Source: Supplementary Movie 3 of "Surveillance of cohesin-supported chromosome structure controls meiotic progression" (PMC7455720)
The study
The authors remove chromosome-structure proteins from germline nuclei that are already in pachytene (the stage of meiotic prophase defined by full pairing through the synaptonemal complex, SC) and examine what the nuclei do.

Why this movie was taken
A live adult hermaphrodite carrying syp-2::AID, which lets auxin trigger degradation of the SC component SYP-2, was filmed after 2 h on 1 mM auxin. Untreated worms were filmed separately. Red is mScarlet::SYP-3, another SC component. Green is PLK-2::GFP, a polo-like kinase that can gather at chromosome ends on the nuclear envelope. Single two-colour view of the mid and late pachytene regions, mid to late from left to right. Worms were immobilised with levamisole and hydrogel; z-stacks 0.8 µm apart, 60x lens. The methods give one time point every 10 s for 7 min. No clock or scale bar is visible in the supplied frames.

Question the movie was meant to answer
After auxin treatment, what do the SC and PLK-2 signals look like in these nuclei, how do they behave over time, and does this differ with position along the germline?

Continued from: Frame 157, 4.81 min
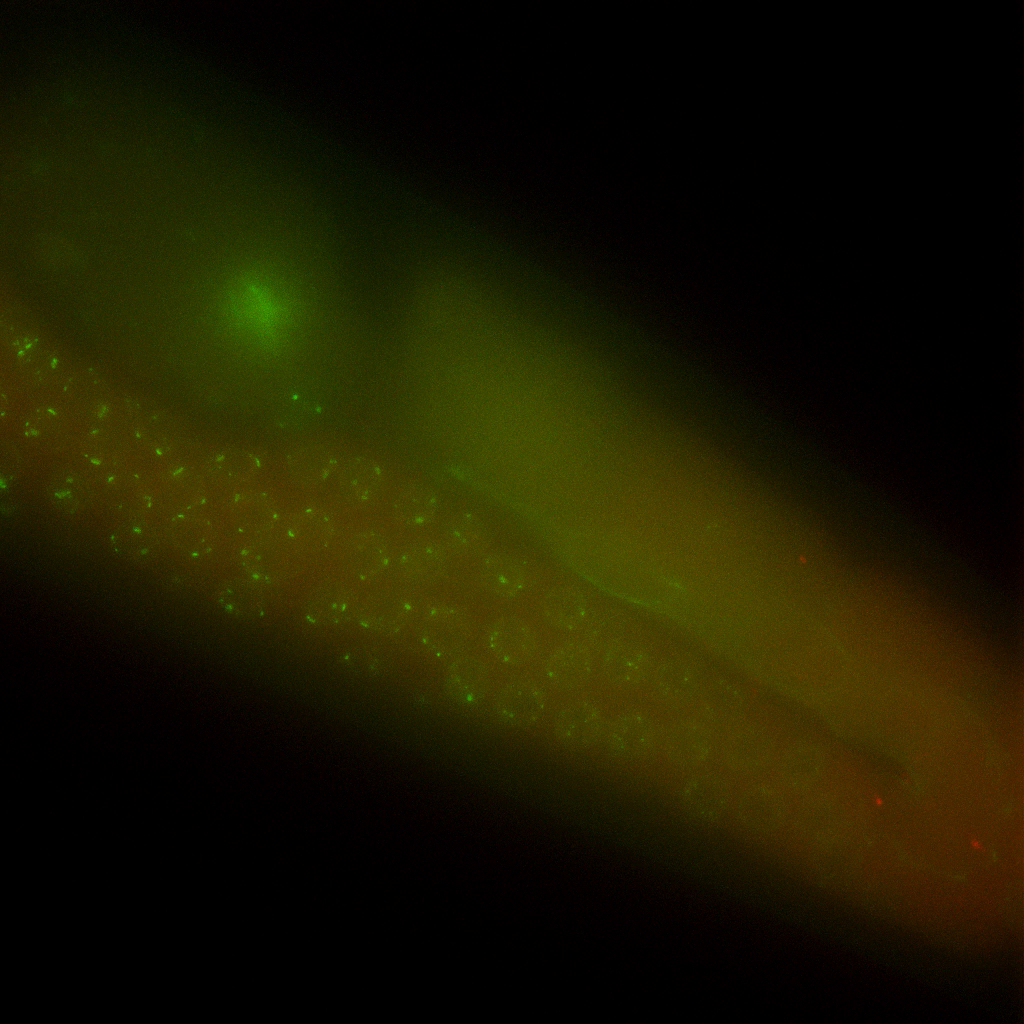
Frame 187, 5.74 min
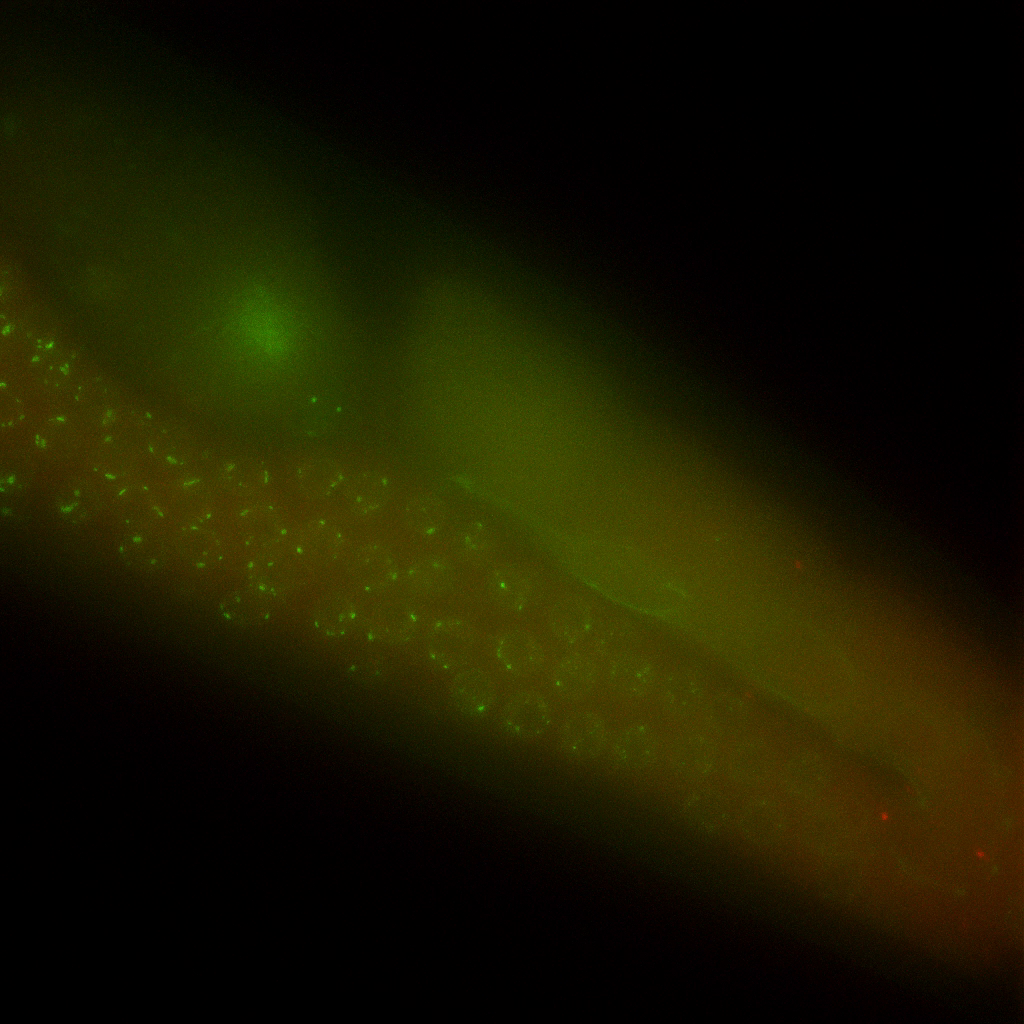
The younger pachytene nuclei continue to hold PLK-2 on the envelope and reposition it locally. Near the youngest edge, a loose cluster of dots draws into a compact, brighter patch, probably as chromosome ends gather, while many neighbours mainly drift with the tissue. Toward late pachytene, the dotted PLK-2 rims remain distinct. One nucleus retains its string of dots along the same side, and another its dominant rim patch, so these ends stay comparatively steady over this minute too. PLK-2 stays faint in the oldest nuclei and SYP-3 ribbons do not return, so the age boundary persists.

In the neighbouring tissue, the short line disappears within the PLK-2 cloud, which then gradually dims and spreads; spindle tilt, defocus or progress through division could each explain this. The nearby PLK-2 pair briefly appears doubled as it shifts position, then returns to two dots with nearly unchanged spacing, which argues against lasting centrosome splitting and again suggests movement during acquisition.

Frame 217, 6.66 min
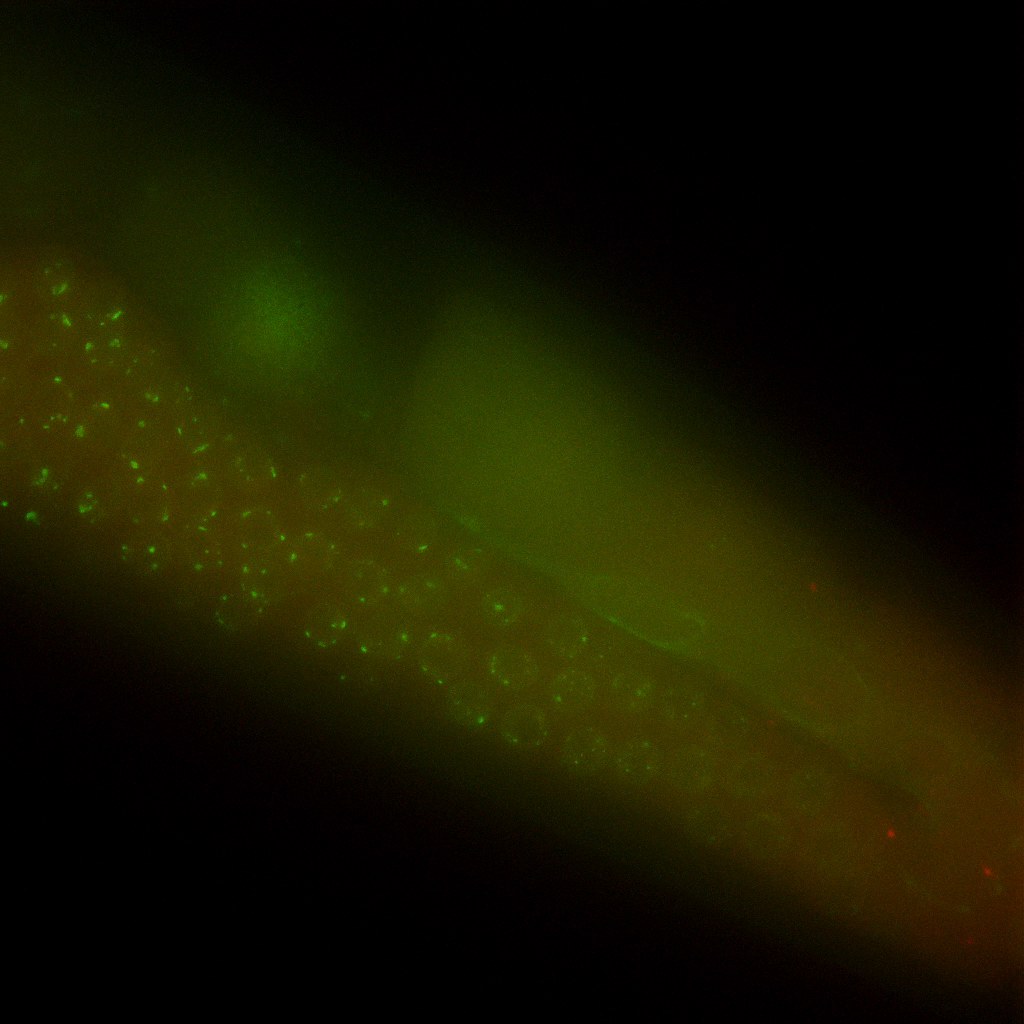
The younger pachytene nuclei keep PLK-2 in bright envelope patches and are still rearranging them. Near the youngest edge, the compact patch that had just gathered is carried along with the tissue while drawing out into a slanted streak, probably as neighbouring chromosome ends line up. Tissue movement also brings younger nuclei into view, and they carry the same bright patches without SYP-3 ribbons.

Toward late pachytene, the dotted PLK-2 rings persist; one nucleus keeps its dominant patch and another still has dots along the same side, so these ends remain comparatively steady. Fainter rims resolve somewhat more clearly in still older nuclei, but without bright patches. Their weak PLK-2 is therefore unlikely to be only defocus, and my "age boundary" is better called a graded decline.

In the neighbouring tissue, the PLK-2 pair dims and vanishes within about 30 s while the cloud broadens. Both structures blurring together makes a focal shift likelier than loss of centrosomal PLK-2, and the stage of division stays unresolved.

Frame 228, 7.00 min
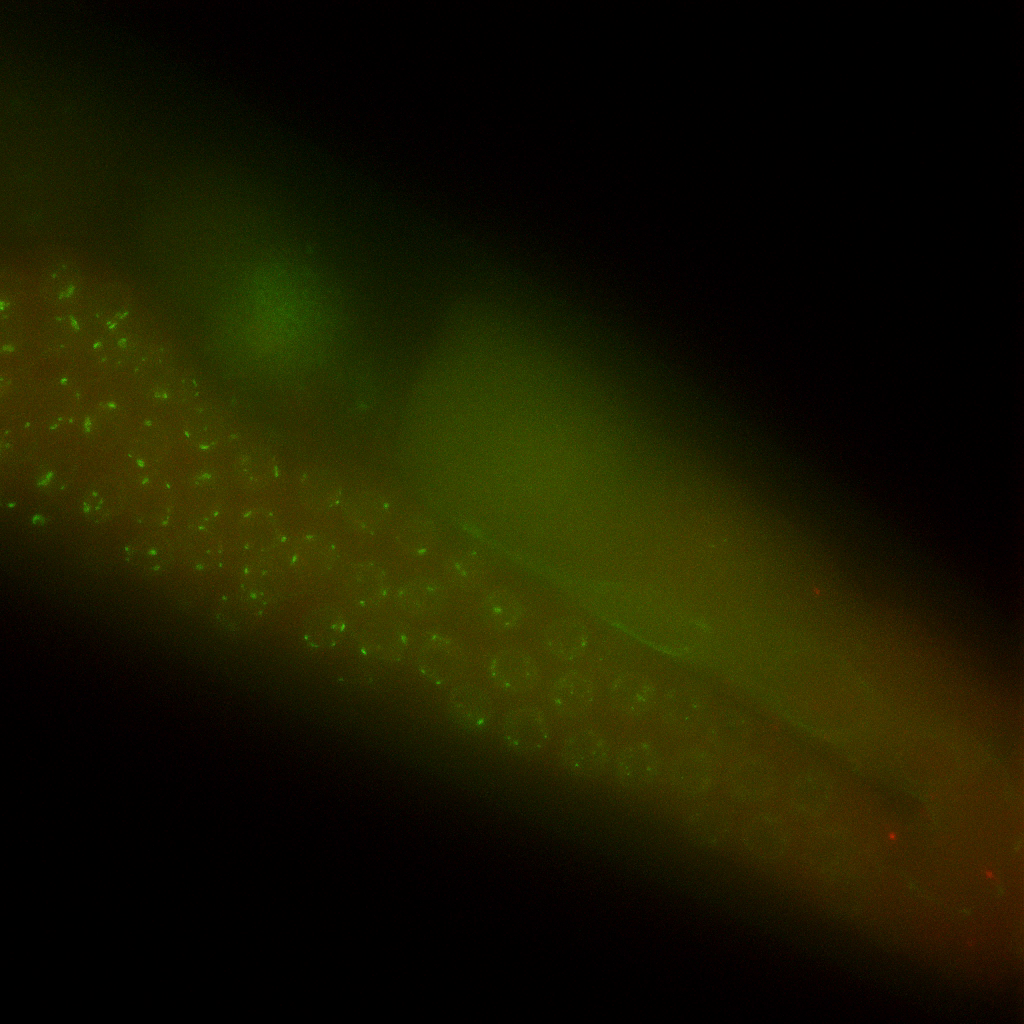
The younger pachytene nuclei keep remodelling their envelope PLK-2 to the end of the recording. Near the youngest edge, the slanted streak loosens into several short pieces and nearby dots, again favouring neighbouring chromosome ends that briefly line up and then part. Below it, a clumped arc opens into separate dots around a rim. The tissue barely shifts over this interval, so drift would not respace dots within one nucleus, though refocusing may contribute.

Toward late pachytene, the dominant patch and the main rim patches hold their sites, while the oldest nuclei show only faint rims. SYP-3 ribbons never return; the remaining haze has faded in the gonad and the neighbouring tissue alike, as bleaching would do. Across seven minutes, then, nuclei with no visible SC ribbons keep PLK-2 on the envelope, with bright, mobile patches when young and progressively weaker, steadier ones with age. In the paper's separate film of an untreated worm, mid and late pachytene nuclei keep SYP-3 ribbons and almost none has bright envelope PLK-2, which supports SYP-2 loss as the cause.

In the neighbouring tissue, the PLK-2 cloud stays diffuse and the pair does not reappear, so the division stage remains unresolved.

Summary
In pachytene, the SC holds paired homologs together. In other work, PLK-2 marks pairing centers on the nuclear envelope early in prophase, where dynein moves chromosome ends, and is later recruited to the SC [PMC9998088]. Here, after 2 h of auxin, SYP-3 forms no resolvable ribbons at 0.00 min and none appear by 7.00 min; its haze only fades, probably by bleaching. The younger nuclei hold PLK-2 in bright envelope patches throughout. These patches meet and part: in one nucleus a single patch splits in two by 2.6 min, the halves touch again by 3.5 min, line up as one near 4.1 min and part by 4.4 min. At the youngest edge, dots gather by 5.74 min, draw into a streak by 6.66 min and break up by 7.00 min. Chromosome ends sliding along the envelope probably explain this, though focus contributes. Toward late pachytene, dotted rims keep their main patches near the same sites, and the oldest nuclei show only faint rims. In the neighbouring tissue, probable embryonic PLK-2 structures turn together around 3.67–3.89 min, then blur; their division stage remains unresolved.

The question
Largely answered for this worm. The SYP-3 signal is diffuse, without ribbons, in every frame; the few compact SYP-3-channel spots are unexplained. PLK-2 forms bright, rearranging patches in younger nuclei, smaller and comparatively steady rim patches farther along, and faint rims in the oldest; patch contrast falls by roughly half and then to about a fifth along the arm, at the start and the end alike. Motion also falls with position: after tissue drift is removed, patches in the youngest nuclei shift by about a tenth of a nuclear diameter in 55 s, and those toward late pachytene by about half as much. These distances are projected, so movement in depth is missed. The paper's untreated film shows the opposite state, with SYP-3 ribbons in the pachytene nuclei and almost no bright PLK-2 envelope patches, which supports SYP-2 loss as the cause. The patches were already present at the start, so their formation was not seen.

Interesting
1. One nucleus toward late pachytene keeps a single dominant PLK-2 patch for seven minutes while the rest of its rim stays weak. One chromosome's pairing center may retain PLK-2 longer, perhaps the X. I have low confidence in the identity; co-imaging the X pairing-center protein HIM-8 would test it.

2. PLK-2 patches in younger nuclei repeatedly join and come apart. In early prophase, SUN-1 aggregates on the envelope likewise fuse and split, usually staying together for less than a minute [PMC2991264], so these pachytene nuclei may have resumed an early-prophase behaviour. I am fairly confident in the joining and parting, less in its meaning, since two overlapping ends can look fused. Tracking marked pairing centers in three dimensions, with and without dynein depletion, would test it.

3. Older nuclei keep detectable PLK-2 while their patches move less, even when patches of similar brightness are compared; the few brightest patches there move about as far as in younger nuclei. Age and the amount of PLK-2 at each end may both matter for mobility. Confidence is moderate, because bright patches are few in the older nuclei. Comparing the motion of the envelope protein SUN-1 between ages, together with local PLK-2 levels, would separate the two.

